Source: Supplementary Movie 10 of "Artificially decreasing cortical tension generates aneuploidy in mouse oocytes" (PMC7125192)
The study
The authors artificially lower the tension of the cortex (the layer under the cell membrane) in mouse oocytes and ask what this does to the spindle and chromosomes in meiosis I. Their main tool, cVCA, is a construct targeted to the cortex that forces Arp2/3-dependent actin nucleation there, giving "extra-soft" oocytes.

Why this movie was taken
To follow individual chromosomes at high time resolution in meiosis I. Left, control oocyte; right, oocyte expressing cVCA. Histone H2B-GFP (grey) labels chromosomes; spindle, cortex and cell outline are not labelled. Spinning-disk imaging at 37 °C, 3 planes 2 µm apart, with the spindle lying parallel to the imaging plane. Filming starts 6 h 30 min after nuclear envelope breakdown, stated as every 20 s for 20 min; no clock is printed, and the file has only about 28 frames, so the exact interval and span of this copy are unsure. Scale bar 10 µm.

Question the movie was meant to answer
How are the chromosomes arranged, how do they move over this period, and do control and cVCA oocytes differ or not?

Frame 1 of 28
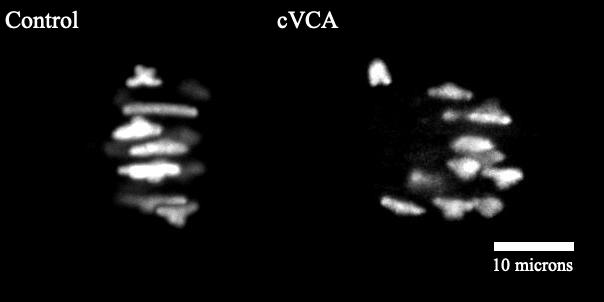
Each oocyte is in meiosis I, its homologous chromosomes held together by crossovers as bivalents (20 in mouse, of which three planes capture only some). Kinetochores of the two homologs normally attach to opposite poles of a barrel-shaped, centriole-free spindle, and balanced pulling, together with pushing on the arms, brings bivalents to the equator. The spindle assembly checkpoint restrains anaphase while attachments are unsettled, though in oocytes a few misaligned bivalents may not hold it (PMC3898714). The normal oocyte cortex softens during meiosis I as Arp2/3 actin displaces myosin-II (PMC4725770); cVCA exaggerates this, so the experiment asks whether extra softening alters chromosome behaviour.

In the control, H2B-GFP shows bivalents stacked in a plate, most drawn out along the presumed spindle axis, as expected if their homologs are being pulled toward opposite poles. The sharply imaged ones centre within about 5 µm along that axis; a few blurred bodies at the edges of the imaged planes flank them, so alignment may not be perfect.

In the cVCA oocyte many bivalents are also elongated along the axis, suggesting tension, but their centres spread over about 15 µm. One compact, notched chromosome mass lies farthest out, toward one presumed pole; an elongated bivalent at the opposite spindle edge lies nearly as far toward it, and others lag between. No separated homolog sets are evident, so this looks like poor alignment, not anaphase. A single frame cannot tell whether these chromosomes are stuck, still congressing, or have left the plate.

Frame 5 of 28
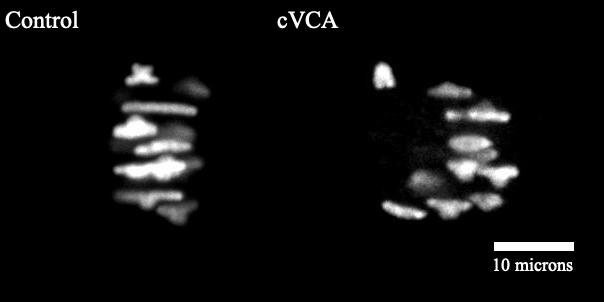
Both oocytes hold their meiosis I arrangement, with no homolog separation, so over these few frames the poor alignment in cVCA is persistent rather than a passing fluctuation.

In the control, bivalents stay stacked and drawn out along the presumed spindle axis, most shifting only by about half a micron. One central bivalent shortens from about 7.4 to 5.6 µm by frame 3 and is back near 7 µm by frame 5, as if pull on its homologs slackened and returned, though a blurred neighbour beside it makes its length less certain. The plate as a whole fits opposing forces close to balance.

In the cVCA oocyte, the outlying compact chromosome creeps about 0.7 µm toward the main group, while the nearest elongated bivalent barely moves and a few on the far side shift about 0.5–0.8 µm the opposite way. That argues against whole-spindle drift and shows that the outlier is mobile, though this is far too little to align it. It may be starting to congress, or just wandering. The elongated off-plate bivalent at the spindle's edge makes no comparable progress. Its elongation persists, so it is probably under tension without being centred. Whether attachments are faulty or the spindle forces are uneven cannot be told from H2B-GFP alone.

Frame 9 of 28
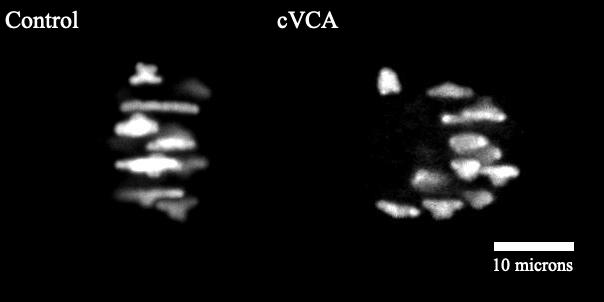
Both oocytes remain before anaphase, with no homolog sets separating, but their chromosomes move differently. The control plate holds its position while one central bivalent shortens over successive frames from roughly 8 to 6 µm: one end retracts toward the equator and the other stays nearly fixed. Pull on that homolog may have eased briefly, though tilting out of the imaged planes would look similar.

In the cVCA oocyte, the outlying compact chromosome moves another 0.9 µm or so, partly toward the main group and partly sideways, making slow directed drift likelier than wandering. It is still about 10 µm from the group. Meanwhile three bivalents along the opposite spindle edge shift together by about 0.8 µm the other way, carrying the off-plate elongated one further from the group. Most others barely move, so rotation of the whole spindle explains this poorly. Shared movement of neighbours suggests that their fibres are coupled, or that this side of the spindle is deforming. Motion is therefore present without net alignment.

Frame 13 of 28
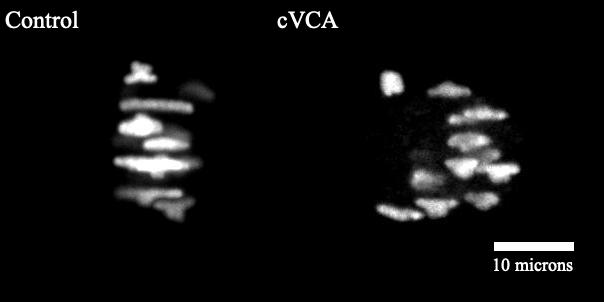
Both oocytes stay before anaphase, but small chromosome movements tighten the control plate and do not gather the cVCA chromosomes.

In the control, two neighbouring off-centre bivalents move about 0.5 µm in opposite directions, each toward the equator, while a long one draws in one end by roughly 0.7 µm. Opposite movements cannot be spindle drift. They fit kinetochore fibres adjusting separately, with centring forces correcting each bivalent.

In the cVCA oocyte, the outlying compact chromosome advances another 0.5 µm or so, supporting slow congression, though it remains far from the group. A long bivalent, or two overlapping ones, pulls its lagging end inward by about 0.9 µm, mostly late. Against this, the middle bivalent on the opposite spindle edge slips about 0.8 µm away from the group, while its two neighbours mainly lengthen. This weakens my earlier idea that those three are coupled. Chromosomes are therefore mobile and probably microtubule-attached, so the defect looks more like poor centring than immobility.

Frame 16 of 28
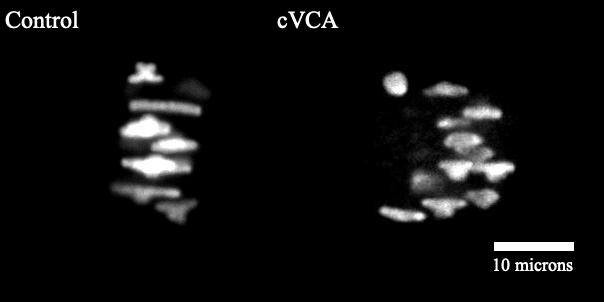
Both oocytes are still before anaphase, with bivalents repositioning one by one rather than homolog sets separating.

In the control, several neighbouring bivalents in one half of the plate shift about 0.6 to 1 µm along the axis toward the same pole, while one near the opposite edge moves about 0.4 µm the other way. The spindle may be tilting slightly, or its fibres adjusting locally, but the plate stays compact.

In the cVCA oocyte, the outlier advances another 0.5 µm and rounds up, losing its notch, perhaps by turning. The core of the main group shifts about 0.6 µm toward it, narrowing the gap from both sides. The middle bivalent on the opposite edge reverses its earlier slip, returning about 1 µm, mostly early on, so that slip was part of a back-and-forth movement. The "long bivalent" now resolves into two overlapping bodies, the smaller sliding poleward fastest at the end; they are probably two bivalents, so its earlier end retraction is unreliable. Motility persists, but centring remains poor.

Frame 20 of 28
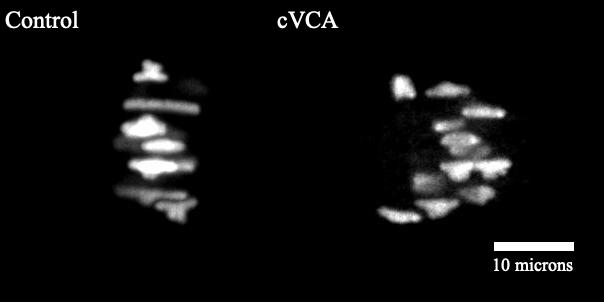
Neither oocyte has begun anaphase, and in both, bivalents make short back-and-forth trips, so the difference lies in where they settle rather than in whether they move.

In the control, one long bivalent slides about 1.5 µm poleward at nearly constant length, then recovers more than half of that. A central bivalent travels about 1.4 µm toward the equator, and two neighbours approach it by about 0.7 µm from the other side, keeping the plate compact. Opposed kinetochore pulls are probably being rebalanced bivalent by bivalent.

In the cVCA oocyte, the outlier advances about 1 µm, mostly early, strengthening the case for slow congression. Its notch reappears, consistent with turning. A core bivalent moves over 1 µm toward the outlier's pole and largely returns. On the opposite edge, the middle bivalent slips away from the group again by 0.9 µm, followed by its inner neighbour, while the outermost one stays off-plate. Attached, force-generating microtubules probably remain, but positional correction is uneven; H2B-GFP cannot show why.

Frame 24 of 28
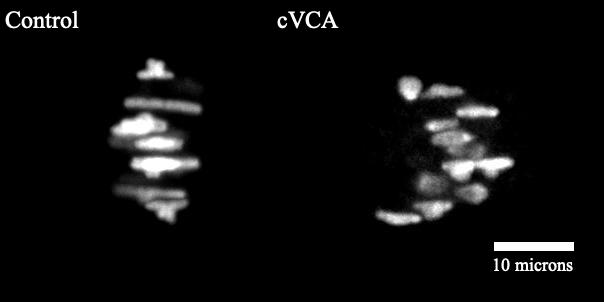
Neither oocyte enters anaphase. The control plate keeps correcting itself bivalent by bivalent, whereas in the cVCA oocyte the outlier reaches its nearest neighbour while the group as a whole stays scattered.

In the control, a central bivalent stretches by roughly 1.3 µm as one end advances steadily poleward while the other ends where it began. Stronger pull on that homolog would do this, though an overlapping bivalent sliding out would look similar. The Y-shaped bivalent at one end of the plate slides about 1.2 µm toward the equator, as centring forces would predict.

In the cVCA oocyte, the outlier advances another 0.9 µm and rounds up again, supporting congression with turning. Several main-group bivalents, including the outlier's nearest neighbour, shift 0.6 to 1 µm toward its pole, so the gap closes from both sides and by frame 24 the two outlines touch in projection. The bright core pair stays put or moves slightly the other way, so this is not whole-spindle drift. On the opposite edge, the middle bivalent slips away by about 1 µm and regains about half, while the outermost barely moves, so centres still span about 11.5 µm. Microtubule forces probably still act, but without settling on a shared equator.

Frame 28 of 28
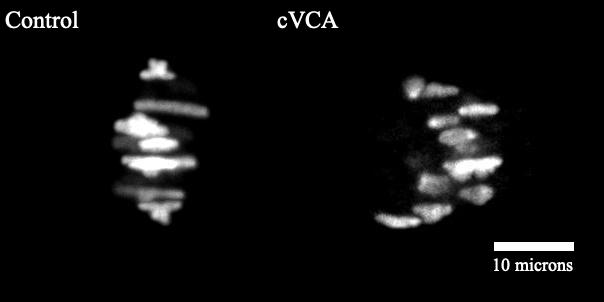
Both oocytes end the movie before anaphase, the control with an actively maintained plate and the cVCA oocyte with mobile but still misaligned bivalents.

In the control, the long bivalent jumps about 1 µm along the axis, mostly in one step. The lower central bivalent then extends its opposite end by roughly the same amount, as expected if each is pulled by its own kinetochore fibres. The Y-shaped bivalent slides a further 0.8 µm and reaches the equator. The sharply imaged centres still span only about 4 µm.

In the cVCA oocyte, the outer member of the bright core pair slides about 1.4 µm inward, fastest at first, and merges in outline with its partner. The outlier advances another 0.6 µm but dims by about a quarter while most neighbours hold their brightness, so it may be turning or leaving the imaged planes, and its contact with its neighbour may be only in projection. The outermost bivalent on the opposite edge stays off-plate. Centres now span about 11 µm, against 15 µm at the start: slow, partial gathering. This cVCA oocyte keeps its chromosomes moving but aligns them poorly. How extra softening might do so, perhaps through excess actin, myosin-II displaced from the cortex, or altered spindle forces, is not shown.

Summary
In meiosis I, kinetochore fibres pull paired homologs toward opposite poles, while centring forces gather the bivalents at the equator before anaphase. Filming began 6 h 30 min after nuclear envelope breakdown. These 28 frames cover about 9 min at the stated 20 s, or 20 min if they sample the whole period.

The control kept a compact plate throughout, apart from a few blurred bodies at the edges of the imaged planes. Its clearly imaged bivalents slid or changed length by about 0.5–2 µm and often recovered, with centres spanning about 5 µm in frame 1 and 4 µm in frame 28.

The cVCA bivalents also moved, but began spread over about 15 µm. The outlier advanced in every interval, nearly 5 µm in all, including about 2 µm sideways, and from frame 24 touched its nearest neighbour in projection. Much of the main group shifted 1–2 µm toward it. On the opposite edge, one bivalent lost nearly 3 µm and the outermost stayed off-plate, leaving a span of about 11 µm. Neither oocyte entered anaphase.

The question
The movie answers partly. Arrangement differs clearly: control bivalents form a plate in every frame, whereas cVCA bivalents are scattered in frame 1 and still misaligned in frame 28. Movement differs less. Both oocytes show individual, sometimes reversing shifts (frames 16–20), so cVCA chromosomes are not immobile. The control's shifts maintain its plate; those in cVCA combine slow congression (the outlier, frames 1–28) with poleward slipping on the opposite edge (frames 1–28, with a brief reversal at frames 13–16). With one oocyte each, three planes, uncertain timing and no spindle label, the movie cannot establish frequency, speed differences, cause, or whether alignment is delayed or fails.

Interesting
1. The longest cVCA bivalents measure about 5–6 µm, against 9 µm in the control. Their homologs may be under weaker tension, but tilt or different chromosomes being in view could explain this. Confidence is low to moderate. Inter-kinetochore distances in full 3D stacks, across many oocytes, would test it.

2. The cVCA bivalents form an arc, loose in frame 1 and tighter by frame 28, with both edges lagging toward the same presumed pole. Several elongated ones also tilt in the same sense, by about 5–15°. Peripheral bivalents may be centred poorly, or the spindle may be bent, turning or asymmetric. The arc is clear, its cause uncertain. Imaging microtubules, poles, spindle actin and myosin-II together would help, as would blocking Arp2/3 or myosin-II: in oocytes and zygotes, cVCA strips myosin-II from the cortex (PMC4725770).

3. The compact outlier travels inward while repeatedly changing shape, and in its last frames dims, as if turning or leaving the imaged planes. It could be a bivalent attached to one pole or carried sideways along microtubules before biorienting; a univalent is also possible. The travel is clear, the mechanism a guess. Kinetochore tracking, cold-stable fibre staining and CENP-E inhibition would distinguish these.

